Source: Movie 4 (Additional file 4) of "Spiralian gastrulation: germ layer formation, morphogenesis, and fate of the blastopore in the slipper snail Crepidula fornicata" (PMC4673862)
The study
The authors use lineage tracers and live imaging to follow the cells around the blastopore (the site where endoderm and mesoderm are internalised) in embryos of this marine snail, in which a cap of small cells spreads over large yolky cells.

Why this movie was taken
It is part of the basic description of later gastrulation in an otherwise normal embryo. The zygote was injected with mRNA for UTPH-GFP, the actin-binding domain of utrophin, which marks F-actin and so cell outlines; its brightness can also differ between cell lineages. Single greyscale panel, ventral view, anterior probably up. The matching figure panels are dated from roughly 97 to 140 h after fertilisation at about 20 °C. Embryos in the study were filmed every 5-10 min; the interval here is not stated, and no clock or scale bar is visible. The small red patch in the last frame is unexplained. Identification rests on file order; the neighbouring Movie 5 looks similar in design.

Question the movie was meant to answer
How do the embryo's outline, the blastopore and the cells around it behave over this period?

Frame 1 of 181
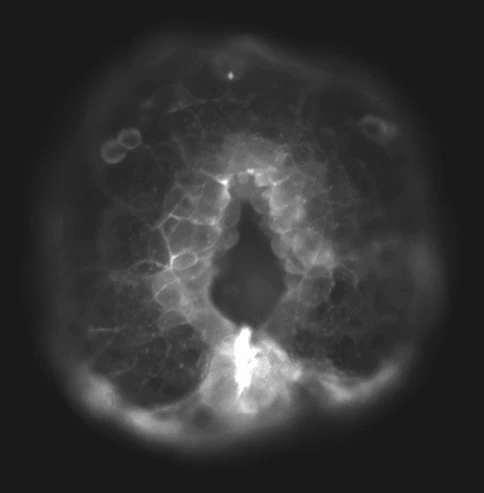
This snail embryo is in the later part of epiboly: a sheet of small, micromere-derived cells has spread over the large yolky cells, and its free edge now rims the blastopore. In *Crepidula*, other work shows that this opening narrows from posterior to anterior as cells of the rear lip converge and intercalate across the midline, and that what remains is displaced forward as the nascent mouth (PMC5603038). The movie asks how the rim closes and how the body changes shape alongside it.

Here the blastopore is still open, a teardrop tapering anteriorly, with dark, probably yolky, interior exposed. UTPH-GFP outlines rounded or polygonal cells stacked several deep along both lateral lips, with some bulging into the gap, while actin is concentrated at several cell junctions. The posterior lip differs: an intense midline streak runs back from the tip of the opening through a bright cell mass. Sibling embryos already carry such a bright posterior mass while the opening is still wide, so a strongly labelled posterior lineage is more likely than an actin-rich seam between meeting lips, though one frame cannot exclude the seam or show whether the rim is moving. The embryo remains broadly rounded, with a notch beside the posterior mass.

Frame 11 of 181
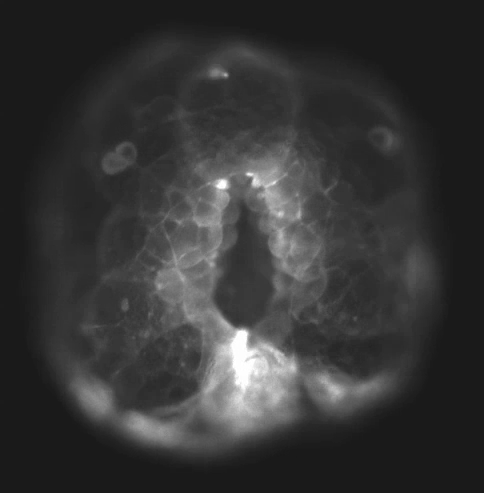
The blastopore is narrowing from side to side. Its lateral lips move toward the midline, more on one flank than the other, so the widest part of the gap loses roughly a fifth of its width while its length barely changes. The narrowing builds up gradually, which suits continued epiboly better than a sudden contraction. The lip cells stay packed as rounded cells several deep, and their junction pattern shifts on both sides, suggesting that neighbours rearrange as the rim shortens. Actin pulling along the edge, crowding from behind or both could drive this.

The posterior actin-rich streak has not lengthened, and the rear corner of the opening stays beside it, so zippering from behind is not yet supported.

At the anterior rim, UTPH-GFP concentrates further in a cell at one corner, perhaps reflecting local contraction. Ahead of it, a broad rounded outline has emerged, possibly tissue bulging or a deeper yolky cell, though a focus shift could also reveal it. The overall body outline is otherwise little changed.

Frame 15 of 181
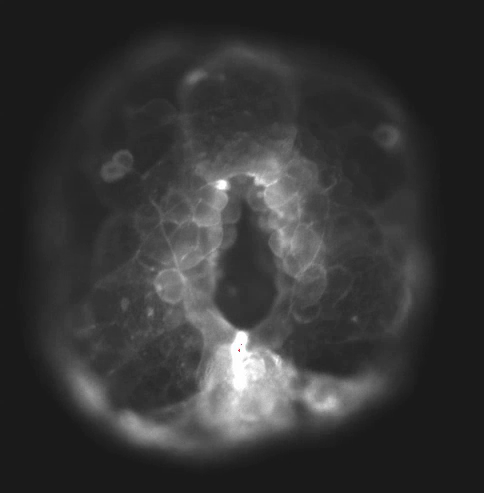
The blastopore has stopped narrowing for now. Its lips keep almost the same spacing and its posterior corner stays beside the actin-rich streak, so closure seems to proceed unevenly and zippering still has no support.

The cells around the rim are more active than the opening itself. UTPH-GFP now traces fuller, rounder outlines in several lip cells, including one on each flank toward the rear and others at one anterior corner, where a sharp straight junction has softened. Loss of junctional tension, or rounding before division, could explain this. No cell visibly splits, though, and a small focus change would also bring out whole outlines.

Beside the posterior notch, the diffuse bright tissue resolves over successive frames into a ring around a dimmer centre, probably a cell or small cluster rounding up or moving into focus. The streak is likely saturated, so its actin level cannot be judged. The anterior bulge persists, making a passing focus artefact less likely.

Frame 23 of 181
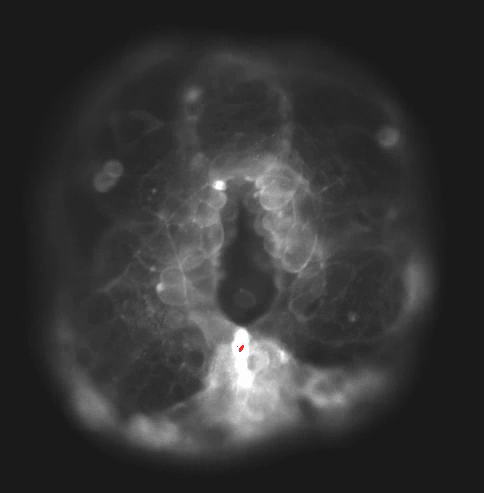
The blastopore still barely closes. Its wide rear part is at most slightly narrower, its posterior corner has crept only a little forward, and the actin-rich streak stays beside it. A zipper of meeting lips would carry the corner forward by more than this, so any seam is advancing very slowly.

The lip cells keep reshaping. At one anterior corner, cells gather into a tight cluster with rounder, overlapping outlines, while on the opposite flank the rounded rear cell flattens against its neighbours and keeps an actin-rich spot on its outer edge. It shows no furrow, so rounding for division remains unsupported here.

Inside the opening, a faint ring gradually sharpens, perhaps an internal cell or yolky bleb rising toward the surface. The anterior bulge's outline also narrows, but several outlines shift together late on, so a small tilt or focus change could contribute. The flagged core of the streak enlarges, probably marking clipped pixels, which suggests its UTPH-GFP signal is getting brighter or coming into better focus.

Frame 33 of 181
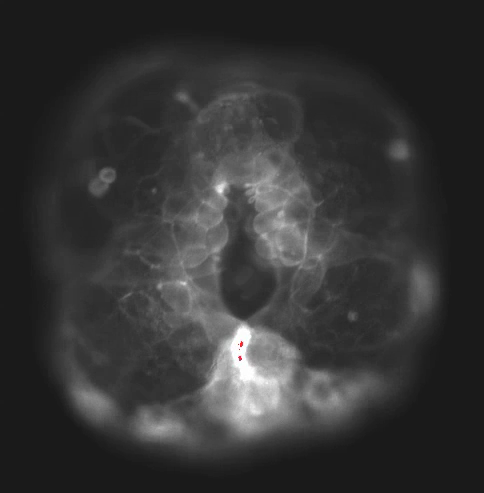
The blastopore is now shortening along its long axis. Its anterior rim moves back and its posterior corner creeps forward, together removing roughly a tenth of its length while the wide rear part barely narrows. The anterior movement gives closure a second front that a purely posterior zipper would not explain, although slight tilt could contribute.

Ahead of the mouth end, the anterior bulge gradually becomes a smaller, sharply outlined dome as its far edge draws back toward the rim. Its tissue may be compacting, or rising into focus. At one anterior corner, the lip forms a row of tiny finger-like folds or protrusions, while the cell cluster there loosens into flatter outlines.

Beside the posterior streak, a rounded cell or mass enlarges and the streak bows around it, so the streak is deformable, whether seam or lineage. The rear lip cell quickly concentrates UTPH-GFP along its anterior border, suggesting junctional tension. Inside the opening, the sharp ring softens to a dim, rounded outline that persists, so an internal cell or yolky bleb is still there but shows no sign of rising further.

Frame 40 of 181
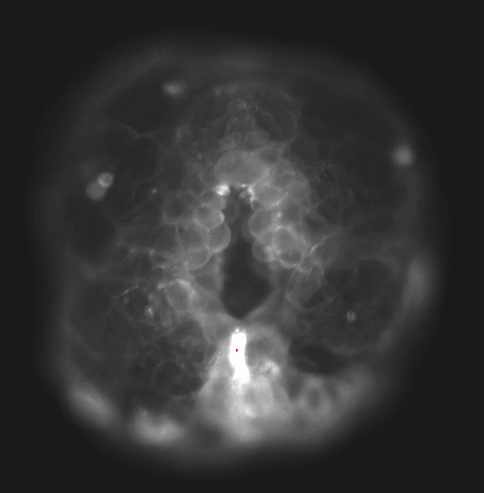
The blastopore narrows from side to side again while its length changes little: the wide rear part loses roughly a seventh of its width, and the bulging lip cells nearer the mouth end draw together. Closure therefore seems to alternate between narrowing and shortening. At the anterior rim, the finger-like folds draw into a compact UTPH-GFP-rich spot, matching the one at the opposite corner. Paired contractile points are possible, though bunched membrane would look similar.

Beside the posterior streak, the rounded mass stays swollen at first, then quickly dims and pulls in, leaving a crumpled bright patch at its rear edge. The streak straightens as this happens, as if a load on it were released. The mass may be contracting or sinking inward, but no division is visible. The streak's front now lies slightly behind the opening's corner, with paler lip tissue between them. The streak is therefore unlikely to be the seam itself, and its position cannot be used to judge whether the rear lips are joining.

The rear lip cell's strong anterior border softens, so any tension there was brief. The anterior dome fades, probably partly through focus, leaving its compaction unconfirmed.

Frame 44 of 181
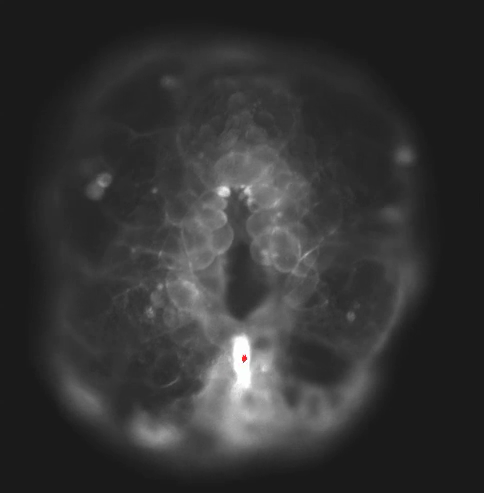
The blastopore keeps narrowing from side to side. Its wide rear part loses roughly another eighth of its width and the lip cells near the mouth end draw closer, while length barely changes. The posterior corner holds its place as the front of the actin-rich streak retreats slightly, widening the pale band between them. Because the corner itself is still, the rear lips are not visibly joining in this interval, and the retreat belongs to the streak.

Beside the streak, the rounded mass continues to shrink: its dim centre contracts steadily to a small pit, while the crumpled patch condenses into a UTPH-GFP-rich spot and then fades. This order would suit a cell constricting its exposed surface and sinking inward, but it could also be a bleb retracting or leaving focus.

Along the nearby flank, the outer layer sharpens into a smooth arc reaching the posterior mass, while the dark space beneath enlarges and the posterior flank draws inward. Surface tissue may be stretching across the notch, or tilt may be exposing its edge. One lateral lip cell becomes larger and rounder in outline, without a visible furrow.

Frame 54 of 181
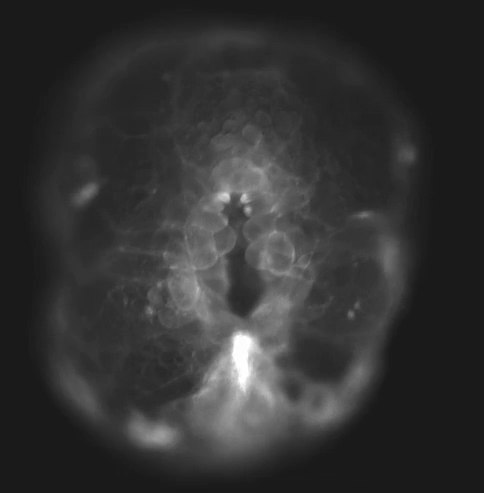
The blastopore is being pinched at mid-length. The bulging lip cells from the two flanks now nearly face each other, and the gap between them shrinks by about a third or more, while the rear part narrows less. The anterior rim also shifts rearward, trimming the opening by roughly a twentieth or more, and the posterior corner barely moves. The large rounded lip cell moves inward without a furrow, so closure here reflects displacement of lip cells, whether pushed from behind or pulled along the rim.

Beside the actin-rich streak, the small pit disappears early, which completes the mass's collapse without proving internalisation. The adjacent rear lip then brightens into a broad lobe, and the streak gradually becomes a wedge, wider at its front, with fibre-like strands fanning rearward on both sides. Tissue may be converging on the midline there, although refocusing could reveal the strands. The clipped core grows briefly, then vanishes, so the streak's peak signal is not steadily rising.

The embryo itself becomes longer and more tapered, its length rising from about 1.13 to 1.2 times its width. Landmarks in the posterior yolk hardly move meanwhile, so this is probably a real shape change rather than mainly tilt.

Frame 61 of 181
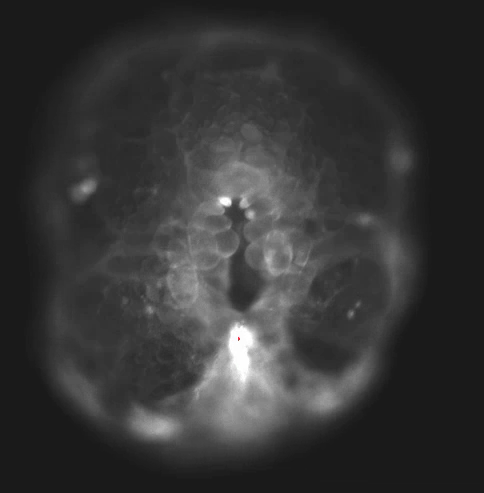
The blastopore is now closing along its length as well as at its waist. The anterior rim moves back and the posterior corner forward, shortening the opening by nearly a tenth, while one bulging lip cell crosses about half of the remaining gap toward its almost stationary partner. The wide rear part hardly narrows, so the lips could meet first at mid-length.

The actin-rich streak moves forward with the posterior corner, and its rear end shifts too, so it travels rather than lengthens. The posterior tissue moves forward with it while flank landmarks stay nearly fixed. The rear corner may therefore be carried forward by the tissue behind it as well as by any joining of the lips, although tilt could add to the shift. The streak's front gradually swells into a bulbous head and its flagged core returns, consistent with actin or labelled tissue accumulating there.

At one anterior corner UTPH-GFP condenses into a stronger spot, probably local contraction or bunched membrane. A neighbouring large yolky cell's rounded outline becomes clearer on the posterior flank, perhaps partly through focus.

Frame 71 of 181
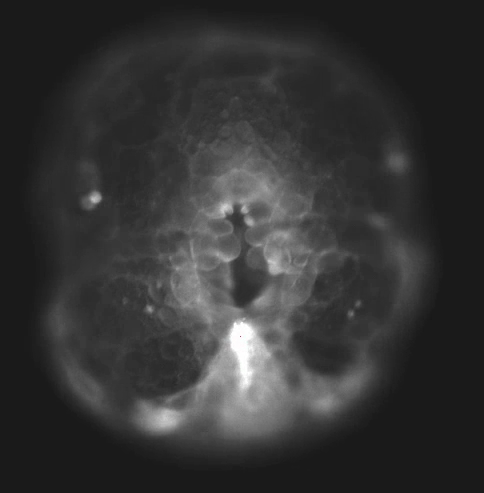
The blastopore keeps shortening, losing a little under a tenth of its length, mostly because its anterior rim moves rearward while the posterior corner creeps forward. The facing lip cells at the waist stay just short of contact and the rear part keeps its width. Anterior tissue and a bright patch on one anterior flank also move rearward, while spots in the posterior yolky cells stay put. The anterior sheet may therefore be shifting toward the rim, though tilt could contribute; other *Crepidula* work describes the head-forming cells being displaced toward the ventral mouth (PMC5603038).

The actin-rich streak now extends at its rear end as a narrow tail, while its head remains just behind the opening. Labelled tissue gathering along the rear midline or changing focus could produce the tail. Strands bordering the posterior wedge also sharpen. The body becomes broader and shorter again, so part of its earlier lengthening was temporary.

One large rounded lip cell concentrates UTPH-GFP on its rear border early on and keeps it there, suggesting sustained local contraction or folded membrane. Behind and lateral to it, small-cell outlines become clearer at the margin of the yolky cell, through spreading or better focus. The anterior-corner spot weakens somewhat but persists.

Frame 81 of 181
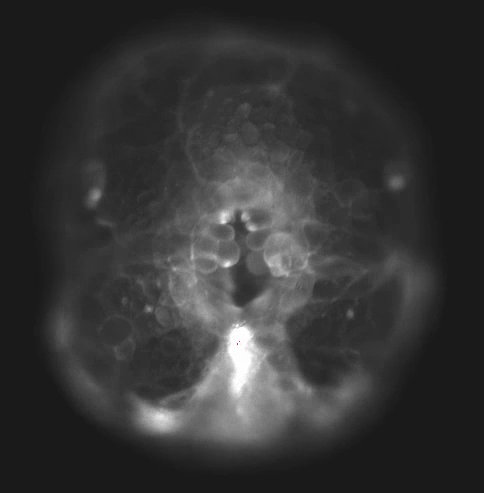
The blastopore shortens only slightly more, by roughly a twentieth, almost entirely from its anterior rim. Its posterior corner and wide rear part hold still, and the facing lip cells at the waist still do not meet. These cells become rounder and more separately outlined, with actin kept at the rear contact of one, so they look like loosely held, bulging cells rather than a smooth contractile cable.

The actin-rich streak broadens and lengthens rearward while its front slips slightly back from the stationary corner. This favours labelled tissue gathering or elongating along the rear midline, independently of the lip, although glare hides cell boundaries.

On one flank, strands gradually extend from the lip cluster across the yolky cell, perhaps borders of surface cells stretched as epiboly thins them. Isolated round outlines also appear over yolk on the opposite flank; these could be cells or yolky blebs entering focus. One lateral bright patch moves rearward while its counterpart hardly does, so the anterior shift is not uniform and slight rotation may contribute.

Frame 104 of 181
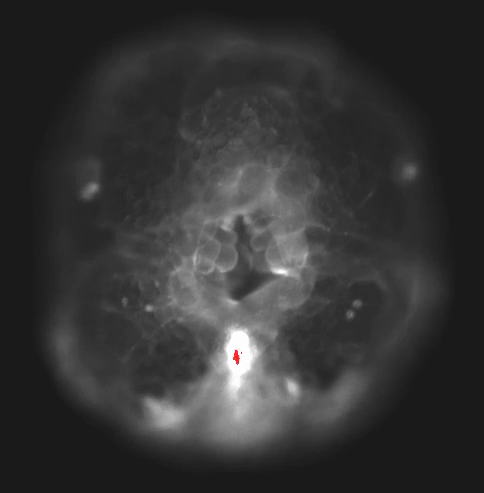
The blastopore shortens by about another tenth, with both ends moving inward, but its rear half widens toward one flank and becomes a lopsided triangle. There, the large rounded lip cell builds a strong UTPH-GFP band on its rear border. The band strengthens steadily, then persists as a short straight edge, suggesting sustained tension that pulls the rim locally outward. A dim round cell in front of it fades from the gap, perhaps sinking inward or leaving focus. The waist therefore reopens slightly, so my suggestion that the lips might meet first there now looks weaker.

The actin-rich streak becomes more compact, and the pale midline tissue between it and the advancing posterior corner lengthens by about half. Closed lip tissue is thus being added or stretched behind the opening, as expected if the rear lips close toward the anterior, though no cell can be followed across the midline. Beside the streak, dim-centred outlines on the posterior wedge gain bright walls and then give way to a single bright spot. This resembles the earlier collapse and could be constriction or rounding, but division is not visible.

Ahead of the mouth end, large rounded outlines appear, through bulging or refocusing. The lateral bright patches shift forward and apart, ending the earlier rearward drift; widening or tilt could explain this.

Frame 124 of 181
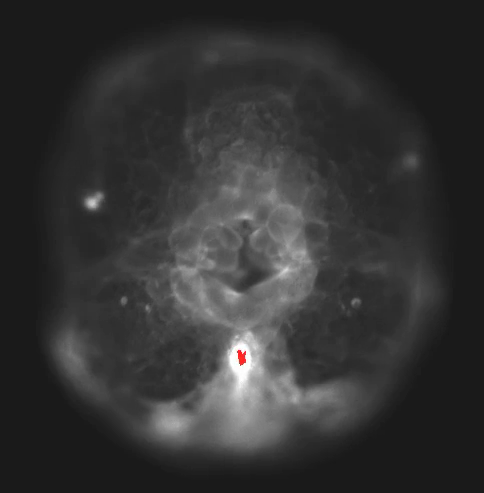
The blastopore shortens again, by roughly a sixth, as its posterior corner moves forward more than its anterior rim moves back. The posterior lip gradually becomes a thick, continuous crescent with a sharp outer border against the yolk and actin-rich streak. The streak's front does not follow the corner, so the midline tissue between them lengthens again by nearly half. A broad lip extending forward along the midline fits the posterior-to-anterior closure by convergence and extension described in *Crepidula* (PMC5603038), but inward folding could also thicken it, better focus would sharpen it, and no cell rearrangement is resolved inside it.

The lip cell's straight UTPH-GFP band persists for most of the interval, then quickly thins into a slanting line as the cells in front rearrange. This suggests that local tension relaxes, or that its border tilts. Rounded lip cells crowd the waist again, narrowing the gap without closing it. Late on, a compact UTPH-GFP-rich spot appears at the midline of the anterior rim, perhaps a new contraction point.

Beside the streak, the bright spot opens into a dim-centred pocket, then crumples. This reversal weakens the earlier reading of simple constriction and fits repeated shape changes or blebbing. The flagged core grows and then shrinks as the streak becomes more compact, so its signal does not rise steadily.

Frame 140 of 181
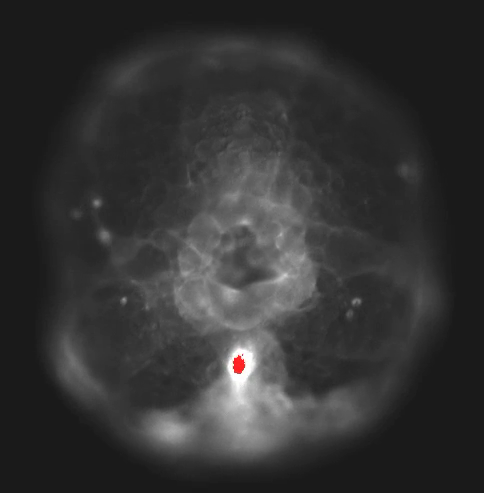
The blastopore is becoming a rounder, mouth-like pit rather than being pinched shut. It shortens by about a tenth, mostly from its anterior rim, while the rounded cells that crowded the waist lose their crisp outlines and leave the front of the gap wider, with dim round cells visible deeper inside. They may be sinking inward, which would suit internalisation or early foregut formation, but a focus change could also dim them. The waist crowding I noted before was therefore temporary.

The thick posterior lip nearly keeps its place, while the front of the actin-rich streak slips back and the streak rounds up, so this widening of the space behind the lip comes mainly from the streak. Beside it, a smooth dome-shaped border emerges, probably a bulging cell or sheet edge.

On one anterior flank, the compact bright patch elongates, then separates into three spots, one moving rearward and toward the lip. Labelled cells may be dispersing, or one cell may be fragmenting; division is not resolved. Nearby, cell borders spanning the lateral yolk become clearer on both flanks, consistent with a stretched surface sheet.

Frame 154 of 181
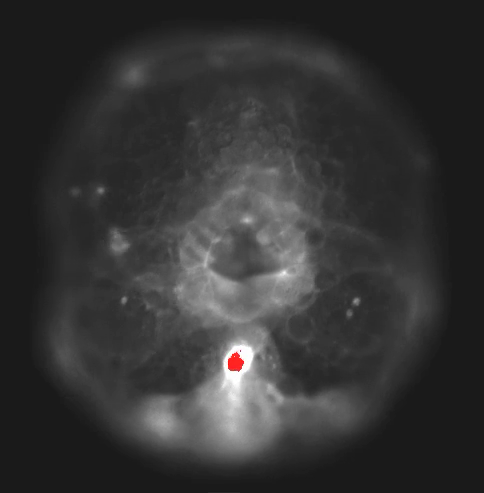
The blastopore is turning into a broad, smoothly rimmed pit, supporting the mouth-like reading. Its posterior lip advances with its thickness kept, so the opening loses about a tenth of its length, while its flanks spread and widen it by roughly a tenth. The anterior rim holds still and keeps a compact UTPH-GFP-rich spot at its midline, perhaps a lasting contraction point or a fold.

On one flank, the rounded lip cells gradually become narrow and radially arranged. Late and quickly, UTPH-GFP forms a smooth, curved band along their inner edge. This suggests the lip is organising into an epithelium with actin at its free border, though a changed viewing angle could expose the same edge. On the opposite flank, a round cell brightens at the rim and then dims, perhaps a transient bulge.

The rearmost of the three lateral spots swells into a ring and then crumples, favouring blebbing or rounding over the dispersal I suggested; no division shows. The posterior actin-rich streak stays compact. Its flagged core grows and then shrinks slightly, while the posterior lip again moves forward ahead of it.

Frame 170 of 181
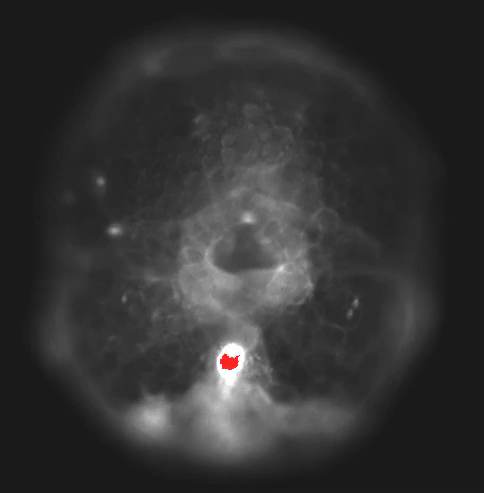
The blastopore resumes slow closure as a small pit. The posterior lip edges forward, removing about a tenth or slightly more of the length, while the width along the rear lip hardly changes and only the front of the pit narrows as pale tissue fills its flanks. The widening I described last time is thus kept along the rear edge. The anterior rim hardly moves, and its midline UTPH-GFP-rich spot persists.

The radial lip cells lose their crisp borders and appear rounder, while the UTPH-GFP band along their inner edge weakens to a faint arc. Either that edge actin was short-lived or it has tilted out of focus, so a stable epithelial rim is not yet established. On the opposite flank, the rear lip swells into a rounded lobe, and the outer border of the posterior lip becomes V-shaped, narrowing toward the streak. The lip also thickens at the midline, so its tissue may be converging and extending there, although the streak itself stays compact and does not follow the opening.

The crumpled lateral patch condenses quickly into a compact spot at its forward edge and then stays there, which fits a rounding or contracting cell. Ahead of the mouth, a cluster of rounded cells becomes clearer, through bulging or focus.

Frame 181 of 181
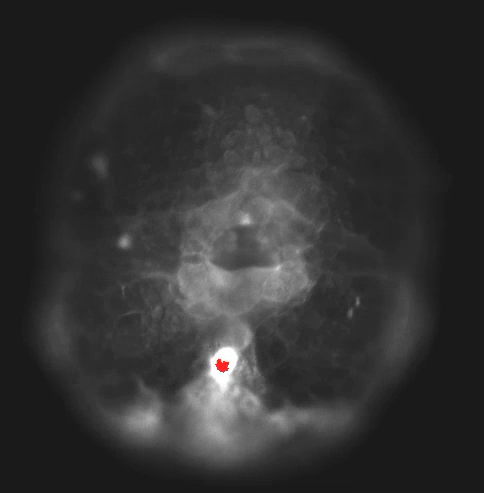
The blastopore ends the movie small but open, now a broad, shallow pit. It loses a little more length, roughly a tenth, as the posterior lip edges forward and pale rounded tissue fills its front, while its width shrinks only slightly. The posterior lip keeps a smooth, nearly straight inner edge, consistent with a folded or tensed epithelial margin. Its outer border still points toward the streak but now carries a rounded lobe on each side.

The actin-rich streak slips slightly rearward as the lip advances, and the dome between them sharpens. Pale midline tissue as long as half of the starting opening now separates the blastopore from the streak, mainly because the rear corner has moved forward. That is where closed lip tissue would lie if the blastopore had shut from behind, although the cells that built it cannot be traced here. On one flank, the two lateral spots separate: one rounds up and moves rearward toward the lip, the other moves forward and blurs late, so they probably belong to independently moving cells.

Behind the lip, surface borders over the yolk become clearer, through spreading or focus. The body outline barely changes. Overall, the blastopore shortened from both ends without sealing, which suits a persisting mouth, although this movie cannot prove that fate.

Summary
In this snail embryo, a sheet of small cells covers large yolky cells, and its lip surrounds the blastopore. In other work on *Crepidula*, the opening narrows from posterior to anterior by convergence and extension of the rear lip, and what remains becomes the mouth (PMC5603038). UTPH-GFP shows rounded lip cells shifting and changing shape as the opening is remodelled. No clock is shown, so times are frame numbers.

From frames 1 to 61, the teardrop-shaped opening lost about half of its rear width, and by frame 61 bulging lip cells nearly met at mid-length. Shortening began between frames 15 and 33 and continued in uneven steps, with both ends moving inward: the anterior rim led until about frame 81, and the posterior lip contributed most of the later advance. By frame 124 the posterior lip was a thick crescent, and from frames 140 to 154 the flanks spread again. At frame 181 the opening was a broad transverse pit, about one-third of its starting length and roughly four-fifths of its starting width. The posterior actin-rich streak compacted and became separated from the lip by pale midline tissue, which grew to about half of the opening's starting length.

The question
The movie answers this partly. The blastopore stays open and changes from a long teardrop (frame 1) to a narrow slit (frame 61), then to a short, wide pit (frame 181). Lip cells bulge, crowd together and disappear from the gap, while the posterior lip becomes a smooth-edged, thickened band (frames 124 and 181). The streak does not follow the closing corner, so it is probably not the seam; the midline tissue lengthening in front of it is compatible with posterior-to-anterior closure, but intercalation cannot be seen. The anterior rim's retreat adds a second front. Spots in the posterior yolk move only a few pixels through frame 154, so tilt is unlikely to explain most of this. The body elongates modestly, its length-to-width ratio rising from about 1.05 to 1.13, with a temporary peak near 1.2 around frame 54. Focus limits claims about internalisation, clear divisions were not resolved, and the movie ends before mouth fate or actual rates can be established.

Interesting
1. The posterior actin-rich streak shortens into a compact spot as the lip moves away (frames 1, 124, 181). Sibling embryos show a bright posterior mass before the lips reach it, so a strongly labelled posterior lineage is likely, although constriction could help compact it. The separation is clear; its cause is uncertain, and the enlarging flagged patch is probably saturation. Lineage tracing with unsaturated confocal imaging and a membrane marker would distinguish these.

2. Narrowing partly reverses into widening as the posterior lip thickens (frames 61–154), and a compact UTPH-GFP-rich spot appears at the anterior midline of the rim near frame 120 and persists. Convergence and extension of the rear lip, axial compression or lip folding could reshape the opening into a mouth. I am fairly confident of the shape change, but not of the forces. Three-dimensional cell tracking and laser cuts in different lip regions could test this.

3. Bright round cells or fragments on the anterior flanks change shape, and those on one flank separate (frames 124–181). They could be motile cells, blebbing cells or dying fragments. Their separation is moderately certain; their identity is unknown. Nuclear and membrane labels, lineage tracing and a cell-death marker would help.

